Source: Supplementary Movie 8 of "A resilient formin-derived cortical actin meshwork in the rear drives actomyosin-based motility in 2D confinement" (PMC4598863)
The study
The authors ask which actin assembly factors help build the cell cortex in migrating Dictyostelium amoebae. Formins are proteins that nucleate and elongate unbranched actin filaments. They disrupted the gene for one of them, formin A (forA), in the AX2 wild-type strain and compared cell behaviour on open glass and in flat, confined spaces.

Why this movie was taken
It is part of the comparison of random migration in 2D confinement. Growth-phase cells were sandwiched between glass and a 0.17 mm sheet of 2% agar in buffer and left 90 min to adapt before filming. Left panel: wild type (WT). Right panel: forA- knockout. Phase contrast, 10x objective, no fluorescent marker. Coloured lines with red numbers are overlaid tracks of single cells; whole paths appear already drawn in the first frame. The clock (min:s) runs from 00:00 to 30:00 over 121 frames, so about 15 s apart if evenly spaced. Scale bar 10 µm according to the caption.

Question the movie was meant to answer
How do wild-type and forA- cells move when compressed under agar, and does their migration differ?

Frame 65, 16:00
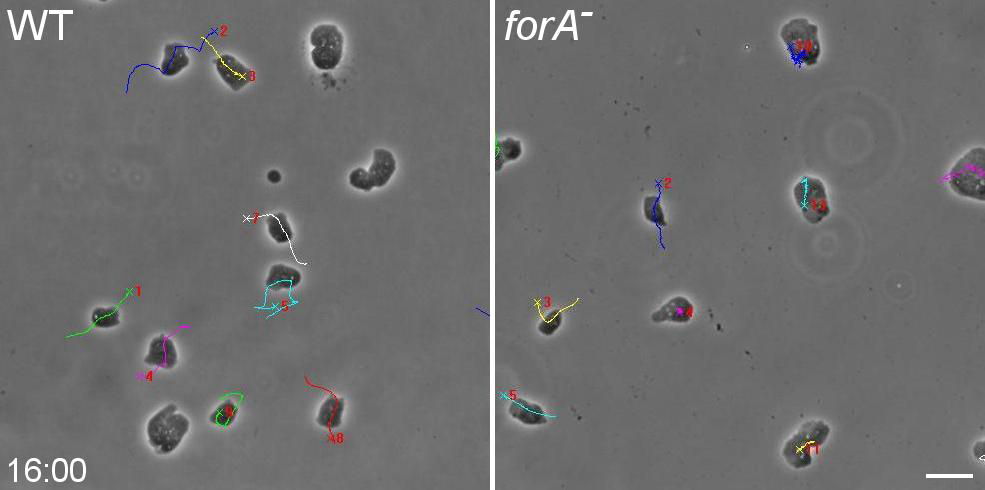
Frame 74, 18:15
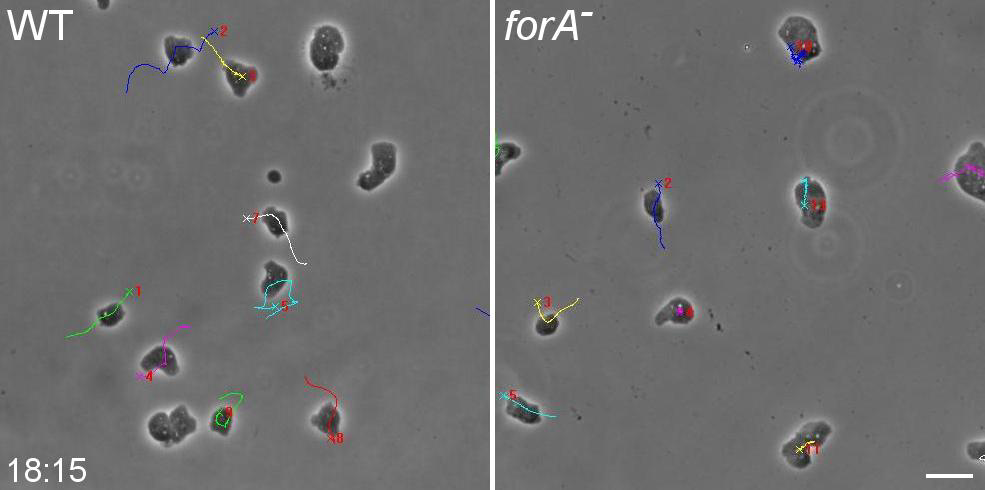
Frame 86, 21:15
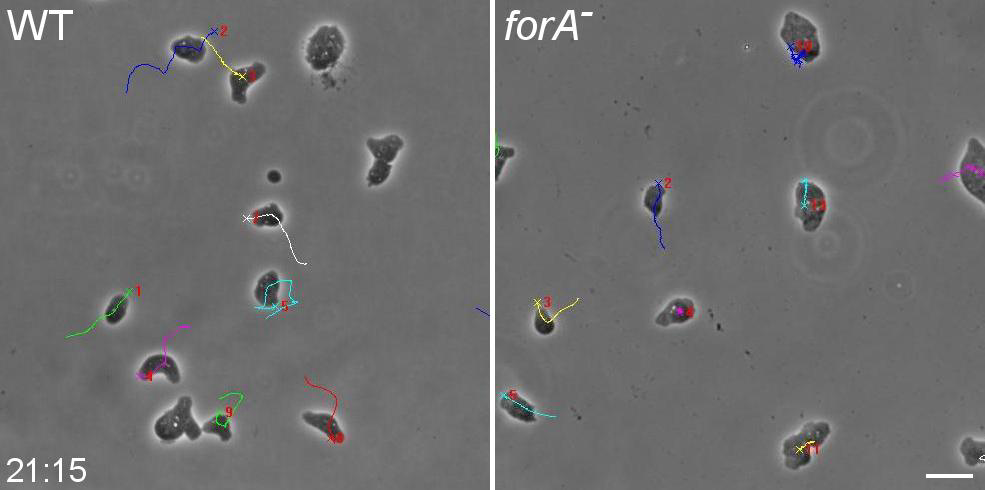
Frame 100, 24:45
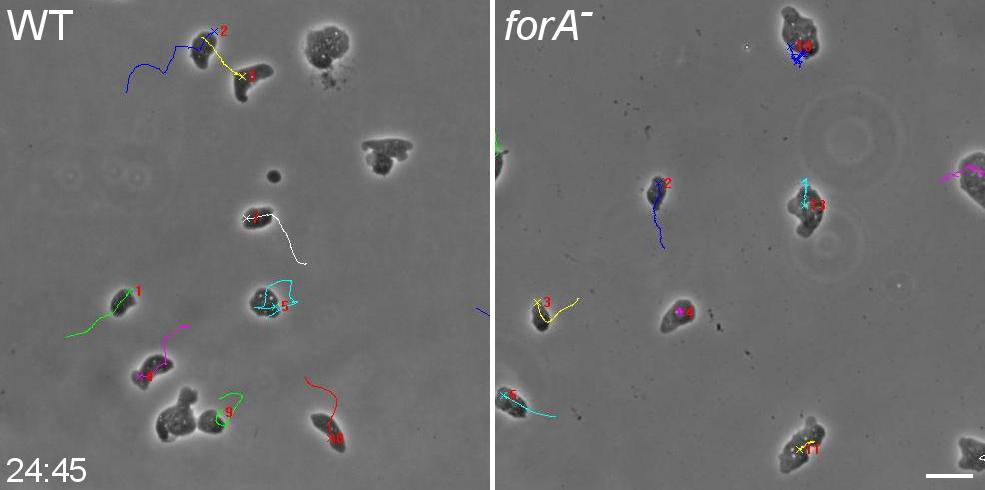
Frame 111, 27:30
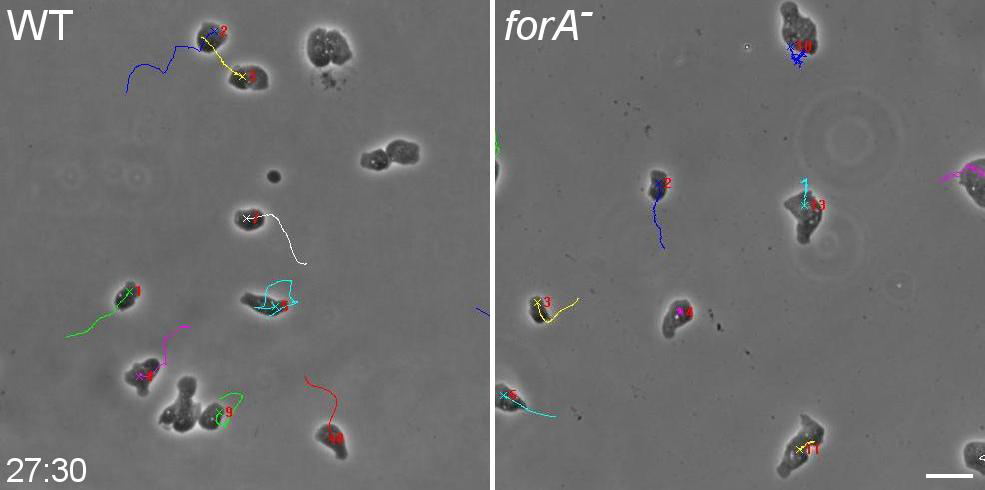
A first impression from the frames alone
A lobed crawling cell becomes two unequal bodies joined at a point without rounding up. Seen: a cloverleaf cell becomes a two-lobed, curved body. Its upper part then spreads opposed arms over a darker lower part, swings into line with it, and the junction narrows to a near-point contact by 30:00. Neither part rounds up. Established: Dictyostelium cells in mitosis usually round up, and multinucleate cells can be pulled apart by traction. Inference: confined traction-driven fission of a multinucleate cell fits, in which competing fronts that normally cost speed become the cutting force. Slow cytokinesis or two adhering cells sliding apart also fit. The lasting difference in phase darkness between the bodies favours two cells or an early separation of the cytoplasm.

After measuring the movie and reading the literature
Two-lobed amoeba thins to a point contact
In one film of flattened wild-type amoebae, one large many-lobed body, about the size of two cells, ends as two crawling halves that touch at a point, but the film cannot tell whether one cell is tearing in two or two touching cells are moving apart.

The tests that would decide this (nuclei, membrane, cytoplasmic continuity) cannot be run on an unlabelled film, so the claim is limited to shape. In 1 of 3 large untracked wild-type bodies in one movie, a lobed body ends as two crawling parts joined at a point; complete separation is seen in 0 of 3. It never rounds, and both parts keep protruding. It is not a splice.

Three details of the first description change on measurement. First, the body does not become lobed at frame 62. It is two ellipses with a deep cleft in frame 1, then a body with a dark side lobe, a cloverleaf, and a three-lobed form; clefts open and heal. Second, the waist does not narrow steadily. It stays near 8-13 pixels, widens to 15-17 at frames 98-104, and collapses late (10 at frame 113, 4 at 120). Third, the difference in darkness is not lasting: it changes sign around frame 56 and nearly vanishes at frame 113, so it does not argue for early separation of cytoplasm.

What is it? The total area is about two typical cells and the final bodies, 428 and 626 pixels, are each of single-cell size. That suits two touching cells, or one large cell. Touching pairs occur under agar: 2 of 2 mhcA- pairs hold a straight interface for 30 minutes, and the upper-right wild-type body shows an interface at times.

Several results go against two cells. No seam could be measured, although the control detected the upper-right pair only weakly. The outline is smooth at frames 62-64, whereas the one certain two-cell contact in the film keeps a visible constriction. Area and darkness shift reciprocally between the parts. Results also go against fission: the waist re-widened, the other two large bodies did not divide, and drift of the split line, overlap or thickness can mimic exchange; an isolated cell's darkness varied almost twofold.

I commit weakly to two cells in close contact (45%), with fission of one large cell next (38%) and joined mitotic daughters third (12%). Mitosis during the film is unlikely because cells dividing under agar become spherical first.

The source paper, in the text searched and in Fig. 3, does not report the event. The nearest known result opened is cytokinesis C in multinucleate myosin II-null cells. If fission were true, the new part would be one wild-type, confined example. No other movie can test repetition in wild type.

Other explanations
1. Traction-driven fission (cytokinesis C-like) of one large, possibly binucleate cell, about 38%. For: no rounding, opposed fronts, clefts that heal, no measurable seam; a dark side lobe grows from 0 to about 260 px between frames 4 and 16 while the rest falls from 901 to 608 px, then the lobe is reabsorbed; integrated darkness of smaller/larger body goes from 9446/22044 at frame 53 to 15934/16575 at frame 80. Against: reciprocal change also follows from a drifting split line or overlap, and integrated darkness is not volume (isolated cell 7 ranged 12500-22600, 5-95 percentile); the waist re-widened at 98-104; the other 2 of 3 large bodies formed clefts and did not divide; no nuclei or force seen. 2. Daughters of an ordinary mitosis still joined by a bridge, about 12%. For: paired bodies in frame 1, thin final link. Against: bodies of whole-cell size, a broad waist for most of the film, many lobes; under agar dividing cells stop, become spherical, elongate and furrow (PMC7156592), which is not seen here. Mitosis starting within the film <3%. 3. Editing, compression or tracking artefact <2% (the body carries no track).

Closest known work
Nearest opened: PMC5735089, whose introduction describes cytokinesis C / traction-mediated cytofission: large multinucleate myosin II-null cells on a substrate divide independently of the cell cycle. Same: division without a mitotic sequence would look like this. Differs: known genotype and nuclei, no agar. Left as new, only if fission is true: one unlabelled wild-type case under agar. PMC7156592 (opened): cells under agar become spherical, elongate and divide normally at about 2 um thickness; here nothing rounds. PMC12824319 (opened): multinucleate giants, and slightly larger wild-type cells from shaken culture; makes a large wild-type cell plausible; no passage on fission under agar found. PMC7349700 (abstract only): unilateral furrows in fused multinucleate cells, mitotic. PMC3343096 (abstract only): model in which traction-mediated protrusive forces can start furrow ingression.

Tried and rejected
Seam contrast across the waist against false cuts and a doublet control: no seam in the target, control too weak to exclude one. Area and darkness exchange: apparent reciprocal shift, not trusted because of boundary drift, overlap and phase nonlinearity. A first split failed because frame 121 was already two objects; an earlier script crashed. Isolated-cell control worked for 1 of 3 cells (cell 7). Forward-backward lobe tracking from frame 16 lost the lobe at frames 1-4 and nearly at 34-37, so lobe identities in frames 1-56 are unreliable. Bright spots sit at the junction (59-70, 76-82, 88-90, 95-97) but flicker, so passage of granules was not provable; similar dots mark the upper-right interface. The known cell 9 contact was compared by eye only. Sizes are in pixels because the caption's 10 um bar would make the cells implausibly small (inference).

